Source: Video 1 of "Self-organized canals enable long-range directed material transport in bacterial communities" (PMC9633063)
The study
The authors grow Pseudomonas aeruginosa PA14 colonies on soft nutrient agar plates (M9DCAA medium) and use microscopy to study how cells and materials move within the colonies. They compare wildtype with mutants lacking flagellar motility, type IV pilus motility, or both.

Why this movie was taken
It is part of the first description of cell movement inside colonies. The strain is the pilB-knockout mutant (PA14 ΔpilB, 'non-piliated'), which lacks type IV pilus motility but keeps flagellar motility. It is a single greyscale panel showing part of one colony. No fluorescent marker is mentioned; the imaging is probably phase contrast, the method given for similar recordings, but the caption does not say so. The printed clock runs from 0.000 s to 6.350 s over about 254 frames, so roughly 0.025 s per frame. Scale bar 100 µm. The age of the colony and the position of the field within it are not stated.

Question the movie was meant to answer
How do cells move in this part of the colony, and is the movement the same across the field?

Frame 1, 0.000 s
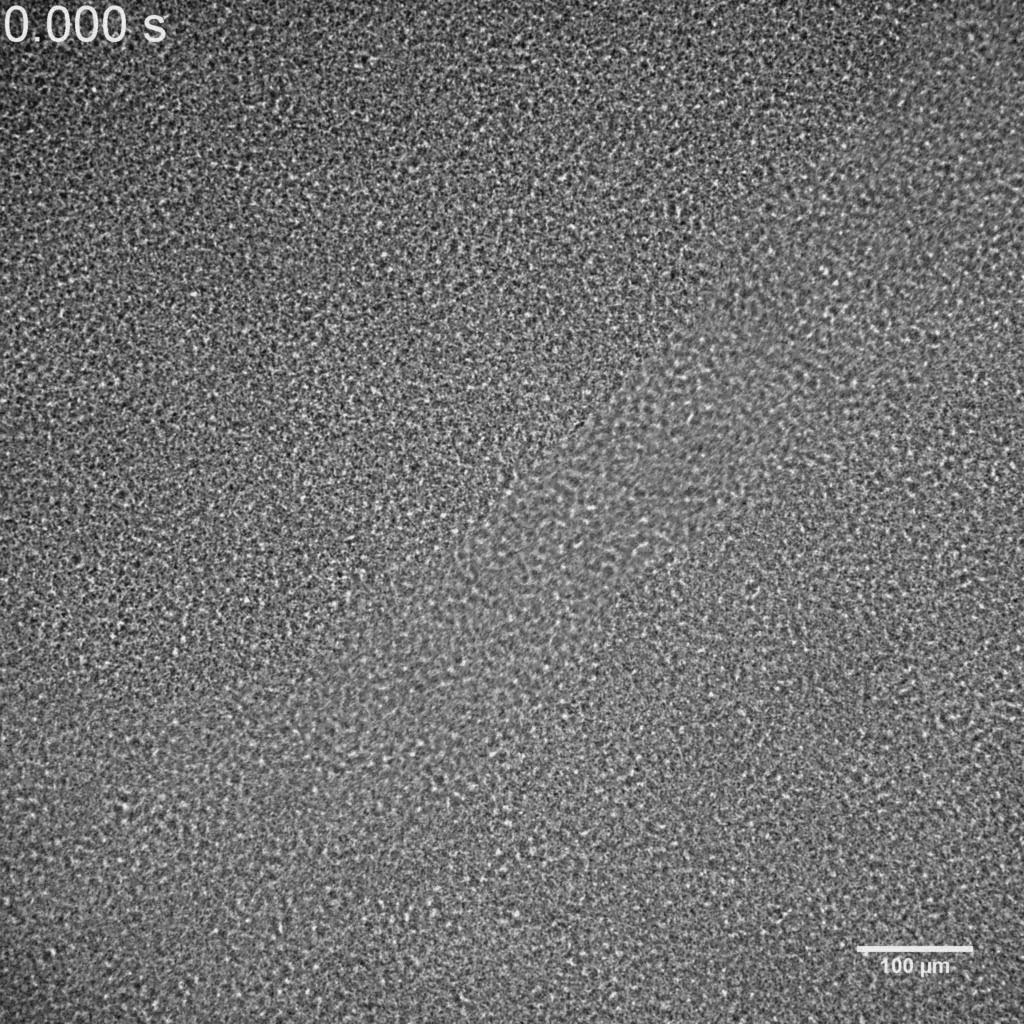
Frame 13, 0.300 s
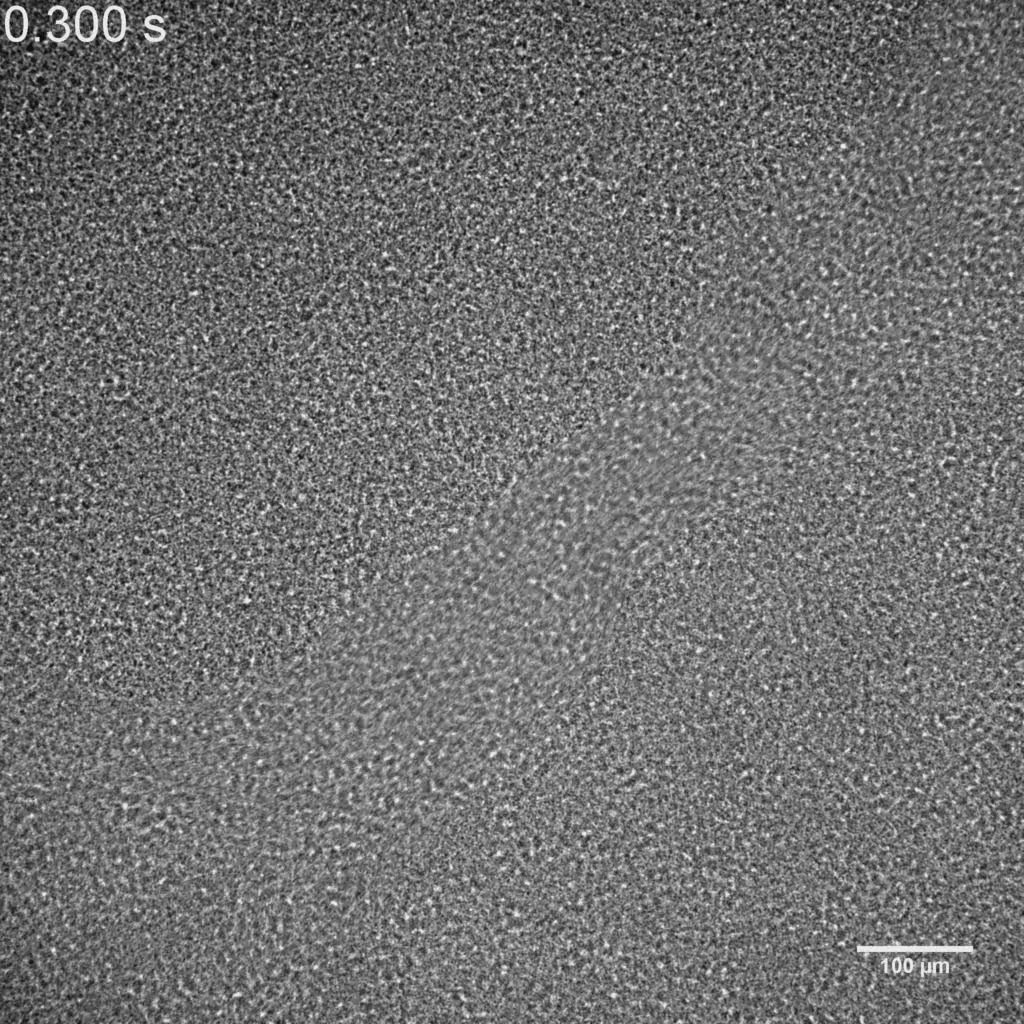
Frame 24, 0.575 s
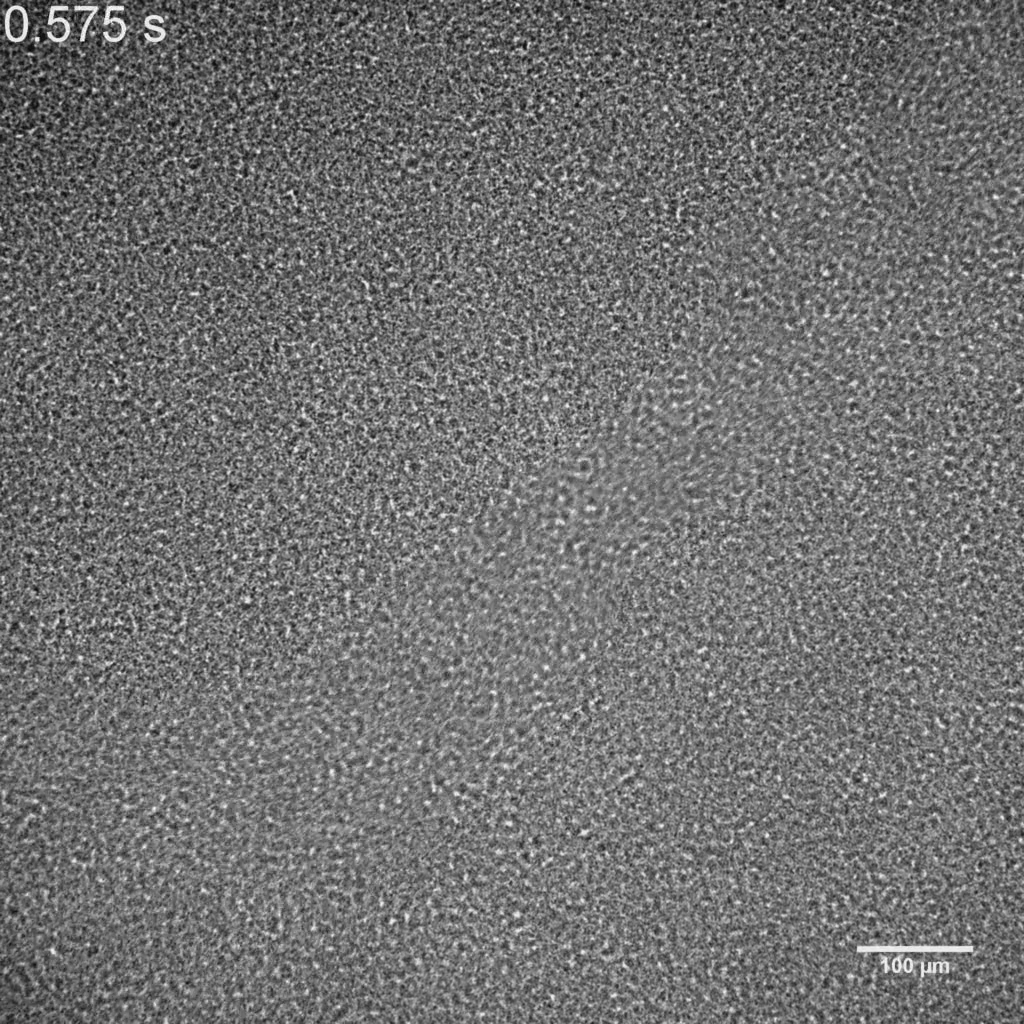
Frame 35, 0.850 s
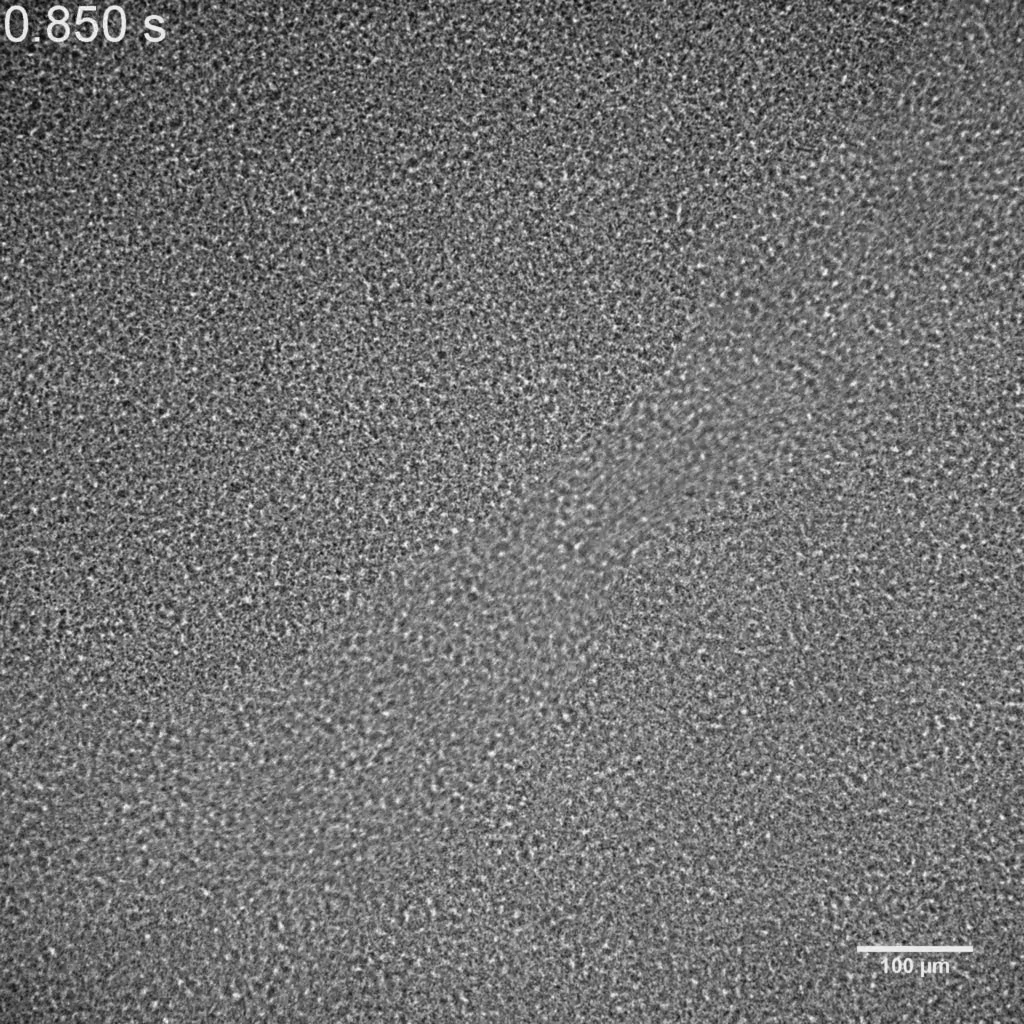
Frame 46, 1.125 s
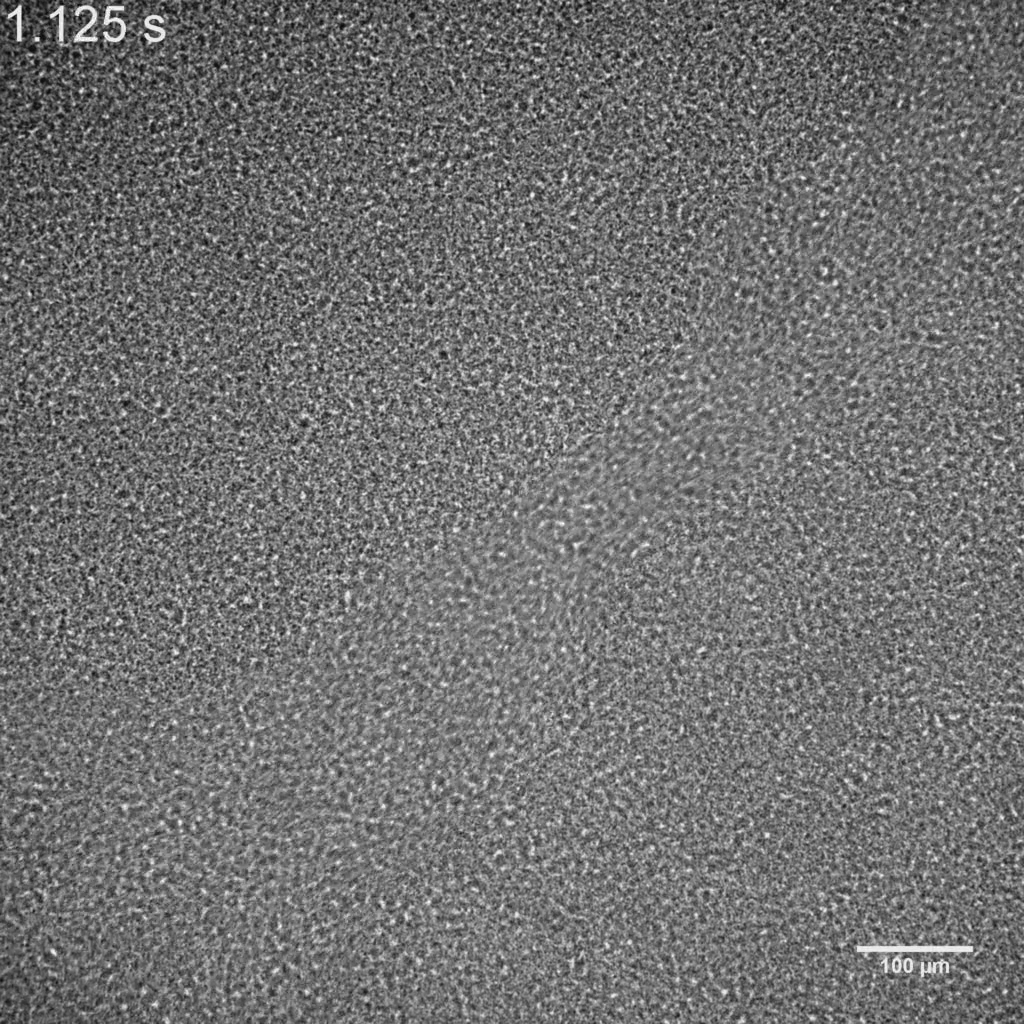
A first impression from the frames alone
A pilus-deficient colony carries cells in a confined, unidirectional stream several times faster than swimming. Seen: a band of softer, streaked grain keeps the same course for 6.35 s between finer-grained flanks, and its pattern is replaced in every view. The notes measured about 300 µm/s in the narrow stretch, about 200 µm/s in the broad end, and creep of only a few µm/s or less in the flanks. Established: swimming runs are near 60 µm/s, and a ΔpilB mutant cannot twitch. Inference: an open fluid conduit inside a dense colony carries cells passively and is refilled from beyond the field. It would move cells and secreted products far faster than diffusion. The driver is not visible here.

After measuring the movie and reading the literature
Fast cell stream inside a colony, already reported
In this one movie, cells stream one way across the colony several times faster than a bacterium swims, between nearly still banks, which is exactly what the source paper shows the movie for; the banks also close in slightly during the clip, most likely because something disturbed the plate.

The first reader is right about what the movie shows, and the source paper already says it. This is one stream in one ΔpilB movie.

A one-way stream crosses the cell layer from upper right to lower left in an hourglass-shaped band. Its fast cells move at about 200 µm/s upstream, roughly 300-450 µm/s in the 100-140 µm neck, about 240 µm/s below it, and 75-140 µm/s where the stream fans out. It is fastest where narrowest, as a continuous fluid should be. Displacement grows consistently over one to four frames and nothing moves in reverse, so aliasing is excluded. The flanks creep at a few µm/s.

Two details were missed. The fast pattern overlies an almost stationary one, which could be cells resting on the agar or a fixed optical texture. And the banks are not passive: after a few quiet frames both start sliding toward the stream, at up to about 10 and 6 µm/s, then slow to about 1 µm/s or less. The stream narrows at all six stations measured, with no consistent change of speed. A frame-difference bump marks the onset, and both flanks share a brief along-stream drift. A jolt or settling of the plate is the likeliest cause, but that is inference. Some evidence is weaker than I would like: long-lag tracking failed in the lower-right flank, edges moved further than the banks, and one width measure was erratic at the neck. None of four other movies shows inward bank motion, and the one tested did not narrow.

That fluid flow carries the cells is plausible but untested in this strain: there are no tracers, and no flagella-less or rhamnolipid-deficient version of this stream. Speed argues against swimming, since flagella-driven colony flows elsewhere peak near 30 µm/s. The paper reports canals of this speed class without flagella, and their retraction under an opposing surfactant gradient. Those results belong to other strains.

The headline is not new. The paper introduces Video 1 with this observation: rapid streams inside ΔpilB colonies, little collective motion beside them, unstable courses, and similarity to the canals. The width here, about 100-220 µm, exceeds its 'tens of microns', a small numerical addition. Closing banks are not mentioned in the passages I read, but with one movie and a disturbance-like onset they are a curiosity. Repeat recordings of undisturbed ΔpilB streams, with beads fixed in the agar, would separate plate settling from real bank flow.

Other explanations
1. Collective flagellar propulsion, about 8%. For: the strain is flagellated and cells outside are motile (caption). Against: flagella-driven colony flow peaks near 30 µm/s in PMC6470179, and similar streams occur without flagella.
2. Aliasing or decoding artefact, including a fast flow hidden in the flanks, under 3%. Against: consistent displacement over lags 1-4, no reverse power, stable contrast, no repeated frames, flank correlation 0.84-0.97 with continuous traces.
3. Stage drift or zoom as the whole cause of the narrowing, under 5%. For: a shared along-stream drift exists. Against: opposite signs across the stream, and no growth with distance from it.
4. Intrinsic closing or meandering of an unstable stream, about 20%. For: the paper calls these courses highly unstable. Against: abrupt onset within a few frames on both sides.
5. Narrowing as a threshold effect, about 10%. For: one of the width measures (steepest gradient) is erratic at the neck, and edge travel exceeds bank travel. Against: half-maximum width, fixed threshold and kymograph traces agree in sign.

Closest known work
PMC9633063 (source; passages opened): the same movie and the same claim. Left over: numbers for the ΔpilB stream and the closing banks.
PMC6470179 (passages opened): one-way fluid streams in colonies of other flagellated bacteria, 20-30 µm wide, about 30 µm/s, flagella-driven at the rim; same in being confined and directed, different in speed, place and driver.
PMC10327653 (passages opened): Marangoni and pressure-driven flow in P. aeruginosa tendrils, mechanism only.
PMC4613199 and PMC6881698 (search hits, not opened): surface-fluid flow above B. subtilis swarms; long-distance tracer transport above swarms.

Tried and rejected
Single-peak PIV gave about 50 µm/s in the neck because the near-stationary pattern won the correlation; replaced by temporal high-pass, multi-lag peaks and slant-stack. Lag-1 neck speeds of 400-450 may be inflated by a diffraction ring, so lag-2 values are given too. The slow pattern inside the stream was too weakly correlated to interpret. Long-lag displacement worked in the upper-left flank (about 3 µm in 0.5 s) but locked to zero shift in the lower-right flank. An exponential fit to the lower-right inflow gave an implausible offset (tau 7.7 s) and no time constant is claimed. Figure 1-video 1 and the appendix videos gave shifts too small for absolute speeds. Two early scripts failed and were rerun.

